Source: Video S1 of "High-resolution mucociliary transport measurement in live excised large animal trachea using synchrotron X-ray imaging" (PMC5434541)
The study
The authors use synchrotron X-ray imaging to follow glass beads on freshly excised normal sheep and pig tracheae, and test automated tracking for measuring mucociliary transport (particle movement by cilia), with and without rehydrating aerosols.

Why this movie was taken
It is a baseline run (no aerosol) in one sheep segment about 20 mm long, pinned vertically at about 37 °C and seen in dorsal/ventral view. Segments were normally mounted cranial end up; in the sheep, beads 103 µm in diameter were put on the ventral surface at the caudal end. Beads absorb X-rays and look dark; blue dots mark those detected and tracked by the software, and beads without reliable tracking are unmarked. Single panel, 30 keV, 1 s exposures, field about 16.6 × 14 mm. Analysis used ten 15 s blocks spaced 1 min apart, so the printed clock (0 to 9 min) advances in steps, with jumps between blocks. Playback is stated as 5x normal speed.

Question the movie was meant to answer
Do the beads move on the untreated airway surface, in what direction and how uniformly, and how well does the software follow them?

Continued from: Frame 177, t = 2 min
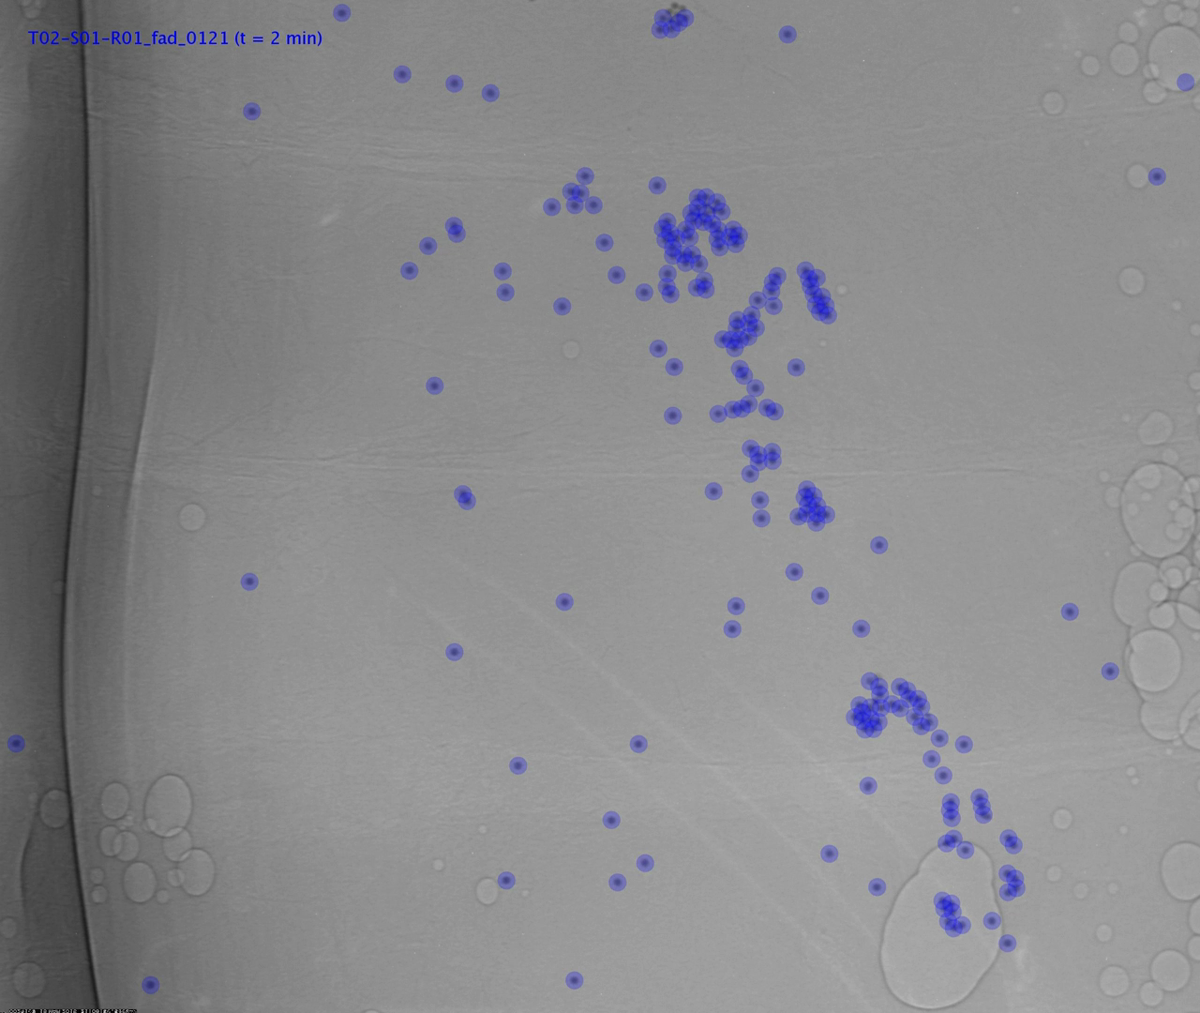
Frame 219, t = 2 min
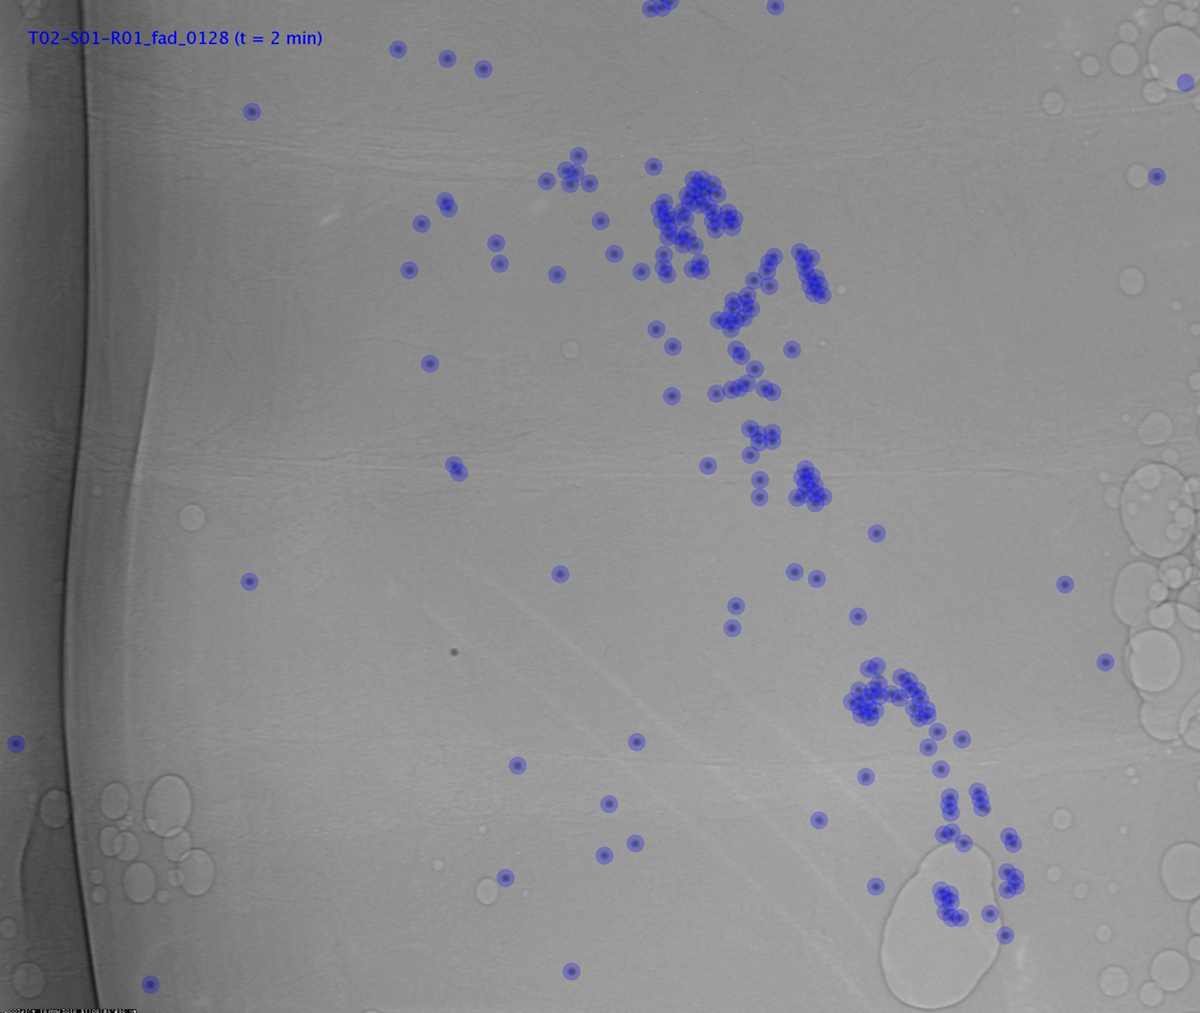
The lining keeps clearing beads at the established lane-specific pace, and the caudal train now looks like a stretching, shearing mass. If frame numbers count seconds, seven passed. Within its leading cluster, the flank toward the visible tissue edge advances about 0.2 mm but the opposite arm only about 0.1 mm, while the tail just behind creeps under 0.1 mm. Mucus linking them probably yields under uneven drag.

A single about 1.5 mm beside the train covers nearly 0.5 mm (4 mm/min). That narrows my "wider slow region": ciliary drive is strong close by, so local mucus properties or tethering fit better, although a bead between them stays fixed.

The arc holds 2 mm/min, and a large clump is leaving cranially. In the main band, a moving single nearly draws level with a stationary neighbour. Tracking drops one motionless bead that remains visible; systematic losses like this would bias average speed upward.

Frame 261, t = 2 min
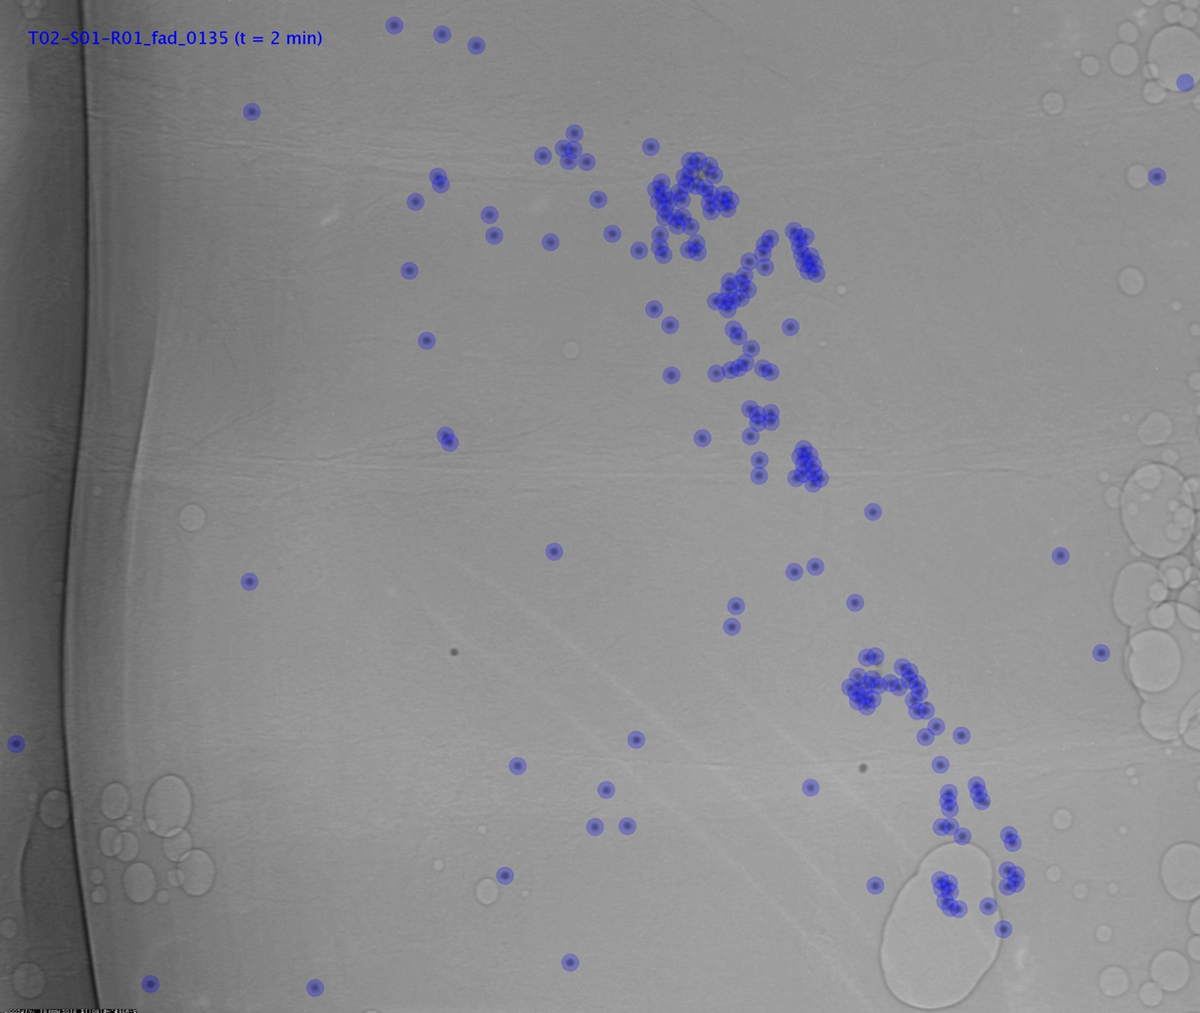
The lining holds its regional pace, but the caudal train is now deforming in two ways at once. If frame numbers count seconds, seven passed. Its leading cluster still stretches, with the flank toward the visible tissue edge advancing 0.2 mm and the other arm 0.1 to 0.15 mm. Behind it, beads over the large bubble move about 0.13 mm and close on a tail managing 0.1 mm or less, while groups just outside the rim, away from the tissue edge, barely move. The strongest local drag therefore now lies beside and ahead of the bubble, further weakening my pinning idea; patchy, viscous or tethered mucus is a likely cause.

The main-band single has passed its stationary neighbour only 0.3 mm away, so that coupling fault is very local. The arc keeps about 2 mm/min and the fastest flanking singles about 4. Beads leave cranially and another enters caudally.

Tracking drops a slow but still advancing bead, so losses are not confined to motionless ones.

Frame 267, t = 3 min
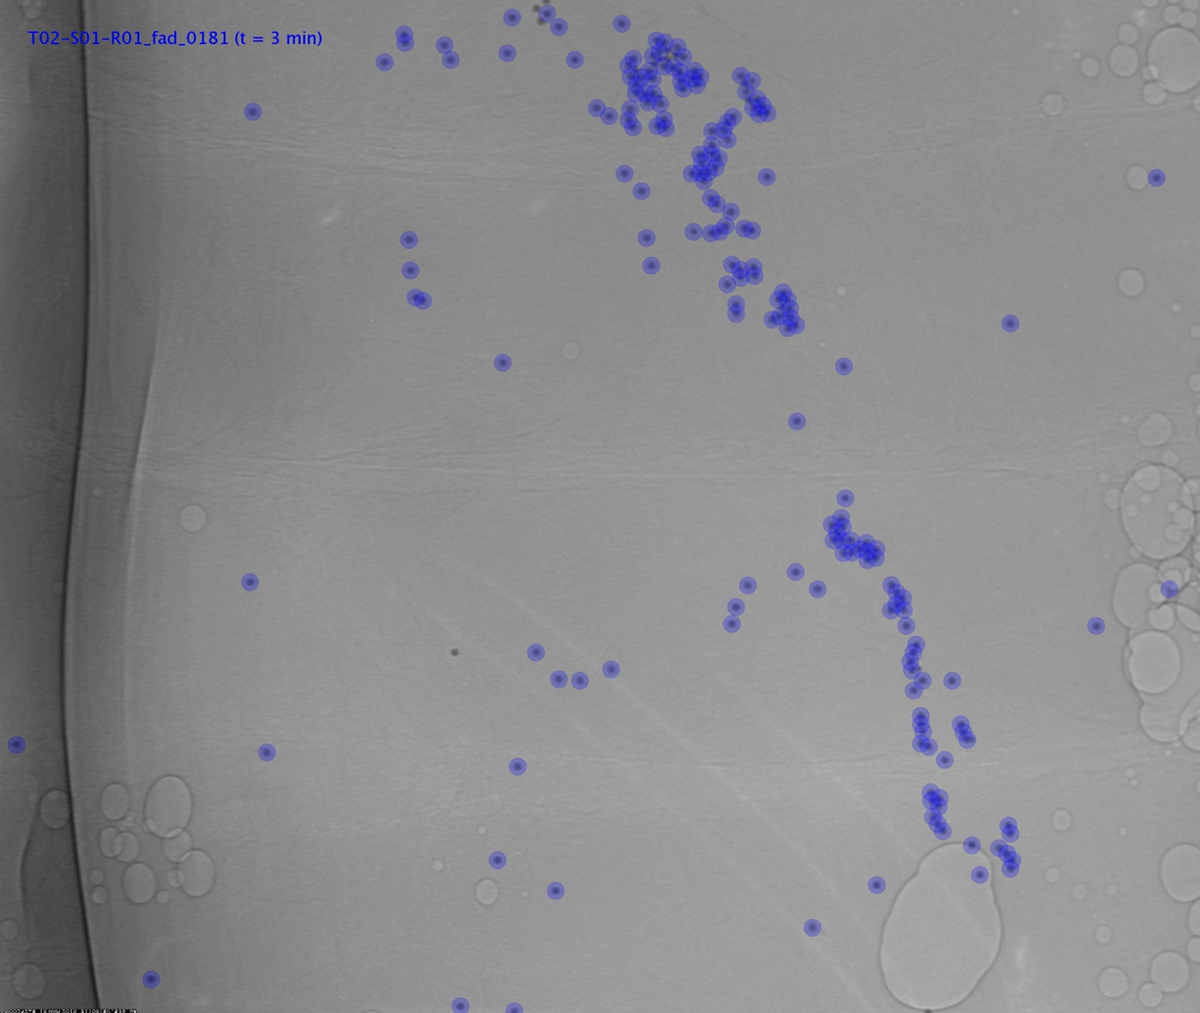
The lining now speeds up the lagging caudal train, so its slowness was not a lasting property of that region as I had proposed. If frame numbers count seconds, 46 s passed. The leading cluster advanced about 2.0 mm (2.6 mm/min), against 0.8 mm over the previous gap, and its arm folded in behind it. Clumps behind managed about 1.1 mm, stretching the train from roughly 3.8 to 5.2 mm. Probably mucus at the front yielded or reached better-coupled epithelium; a change in ciliary beating cannot be excluded.

The bubble's compact clump advanced about 1.2 mm and cleared its rim, which rules out lasting pinning. Groups just beside it, away from the tissue edge, moved only 0.1 to 0.4 mm.

The main band compacts: its rear cluster covered about 2.1 mm, the arc 1.75 mm. Isolated singles reached 3 mm or more, while several others stayed fixed. Beads keep entering caudally, and a small group near the cranial exit is only partly marked.

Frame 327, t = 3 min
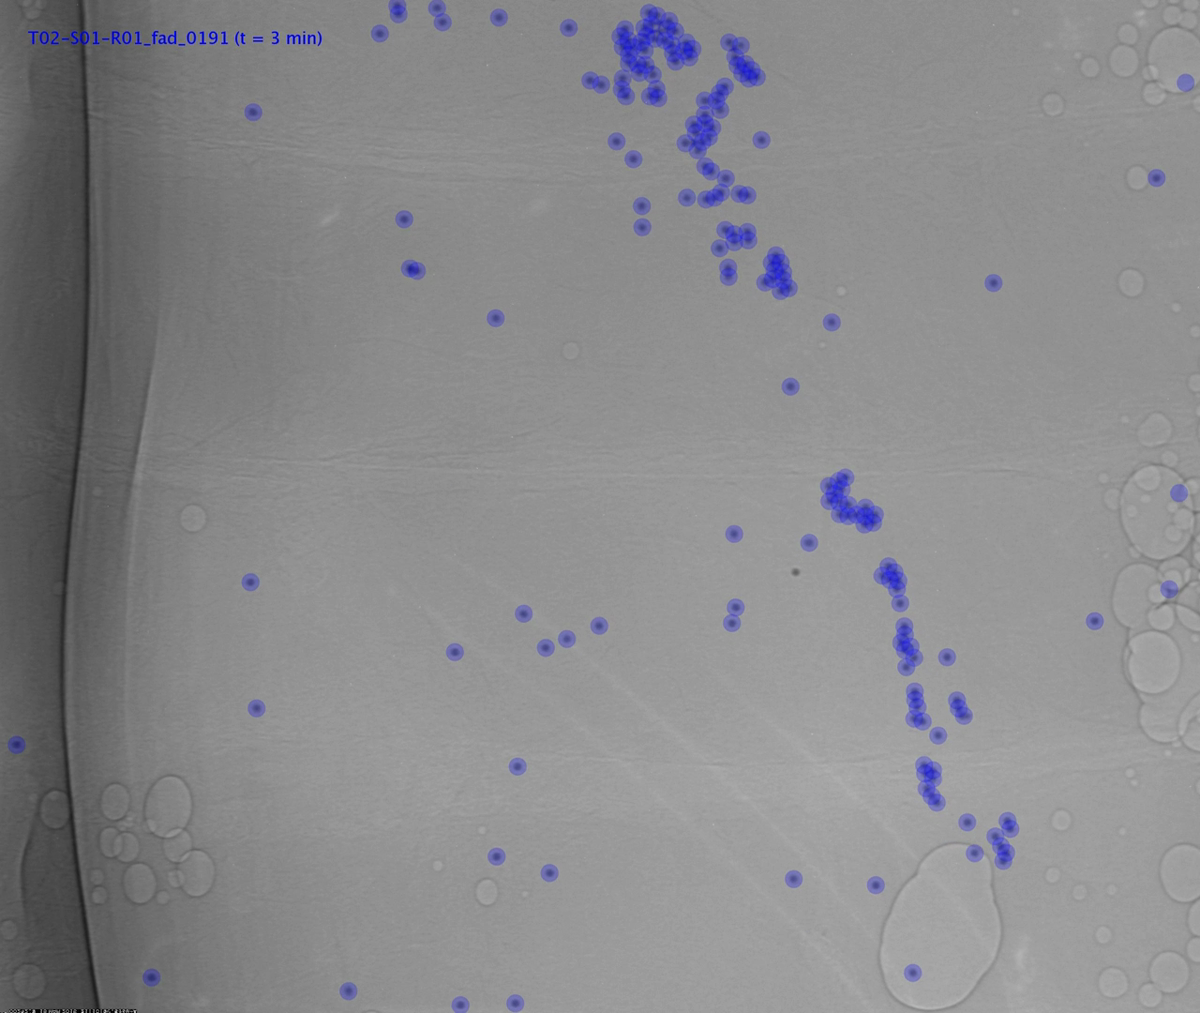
The lining sustains the caudal train's recovery, so the speed-up was not a single slip in the recording gap. If frame numbers count seconds, ten passed. The train's leading cluster covers about 0.5 mm (3 mm/min) and closes on the slower bead ahead of it. Clumps behind manage 0.3 to 0.4 mm, and the tail no longer lags them, so stretching is now mostly behind the front cluster. Probably the mucus along the train has re-coupled to the cilia.

A bead entering caudally crosses the large bubble at over 3 mm/min, yet a single beside it stays fixed and the group on its far flank creeps about 0.1 mm. The strong drag now looks confined to small patches beside the bubble.

Just lateral to the leading cluster, one bead leaves two fixed neighbours at about 4.5 mm/min, and another overtakes a fixed bead. A moving pair near the tissue edge reaches a stationary bead; capture or passing is unresolved. Tracking drops the overtaken bead but regains another fixed one.

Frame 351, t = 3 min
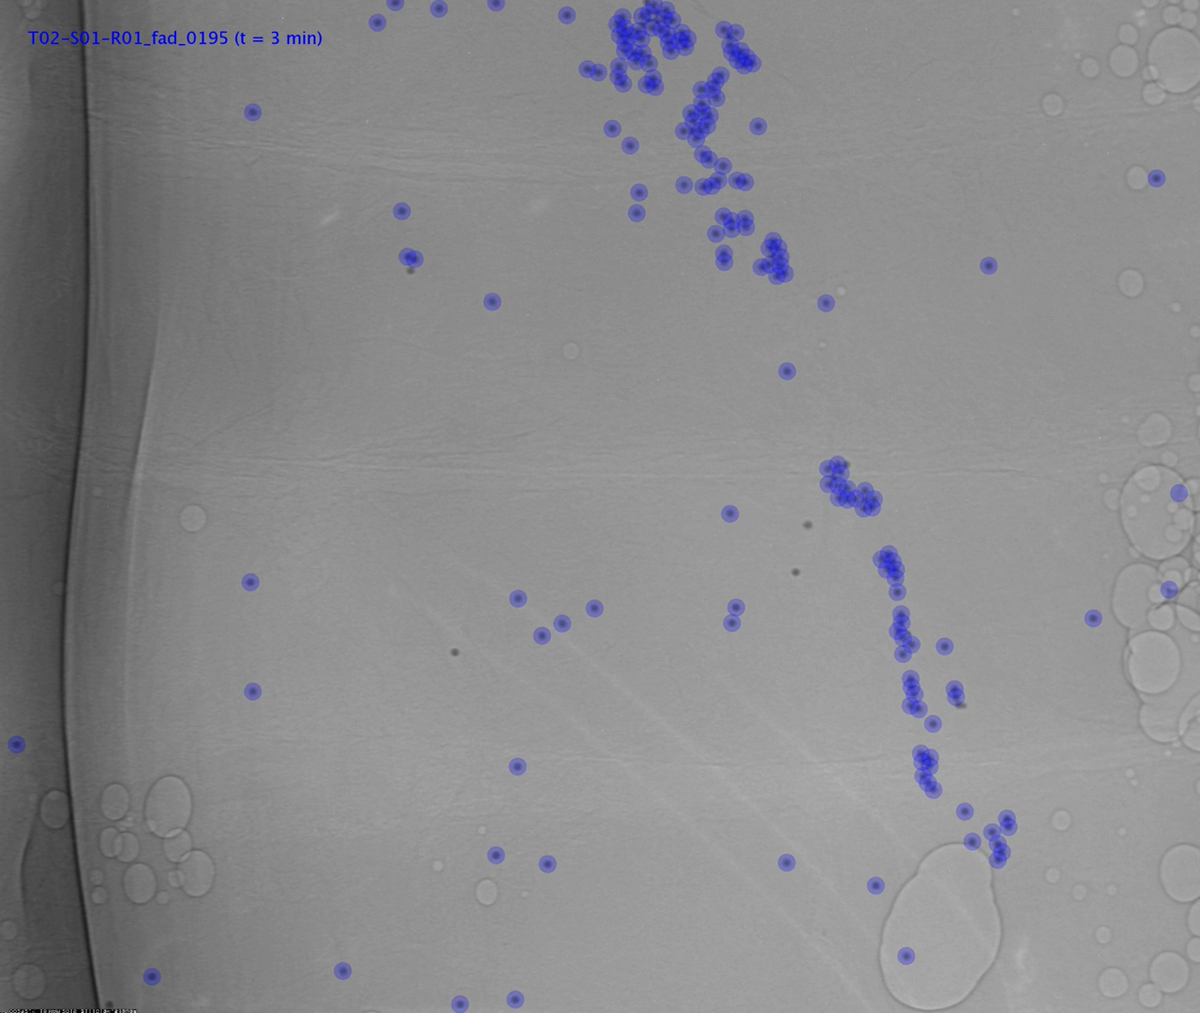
The lining now drives most of the chained beads at nearly one pace, so the earlier stepped gradient along the train has largely levelled. If frame numbers count seconds, four passed. The clumps behind the front, the arc and the main-band clumps each cover about 0.17 mm (2.5 mm/min), while the leading cluster still does about 3 and draws level with the slower bead ahead. Probably mucus along the chain is evenly coupled to the cilia again. The group on the bubble's far flank still manages only about 0.05 mm, though two singles just beside it keep pace with the train; that supports a small patch of drag.

The pair near the tissue edge has passed the stationary bead, which reappears behind it uncaptured. Weak coupling thus again acts without snagging traffic.

Tracking drops a lone bead moving at nearly 4 mm/min as well as a fixed one, so losses need not bias average speed upward as I suggested.

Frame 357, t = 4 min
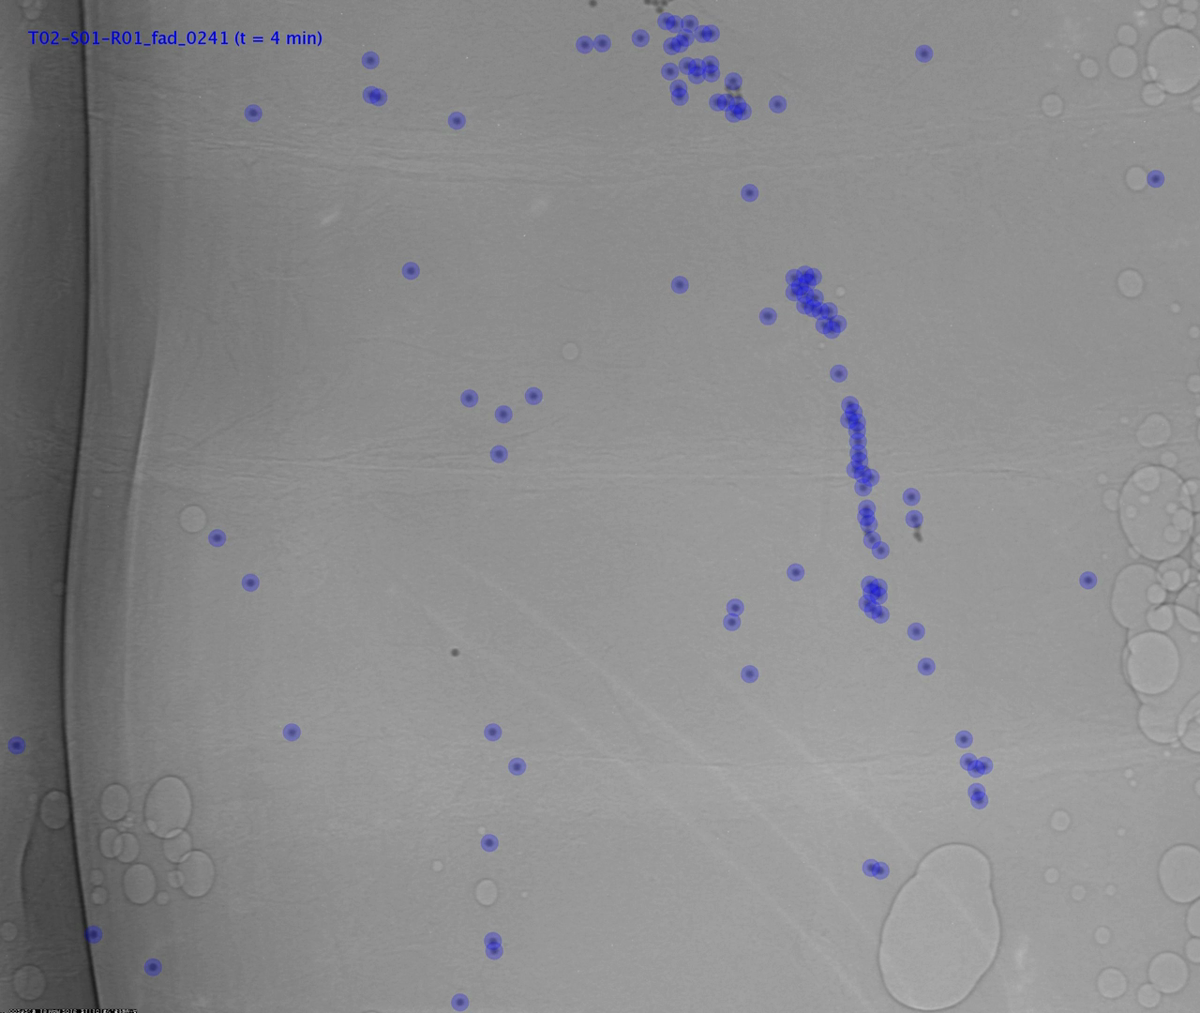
The lining goes on clearing the field faster than new beads arrive, and this gap brings a large drop: resolvable beads fall from about 150 to about 100. Much of the large cranial clump and the lateral column have left, while the surface behind the caudal train is nearly bare. If frame numbers count seconds, 46 s passed.

The train's leading cluster advanced about 2.6 mm (3.4 mm/min), the clump behind it about 2.1 mm and the rear clumps about 2.4 mm. The column therefore compacts while the front pulls away. Flanking singles mostly covered 2.5 to 3.2 mm, so lane speeds have converged, probably because coupling through mucus is more even.

The group on the bubble's far flank moved about 1 mm, correcting my view of a lasting drag patch there. The bead that had been passing a fixed neighbour beside the train ran on, probably about 2.9 mm, and left that neighbour where it was; the long-fixed mid-field beads all kept their places, so faster lanes did not free them. The bead crossing the bubble has probably slowed and drawn up against the bead beside it; capture is possible.

Tracking regains two fixed beads but misses some near the cranial exit.

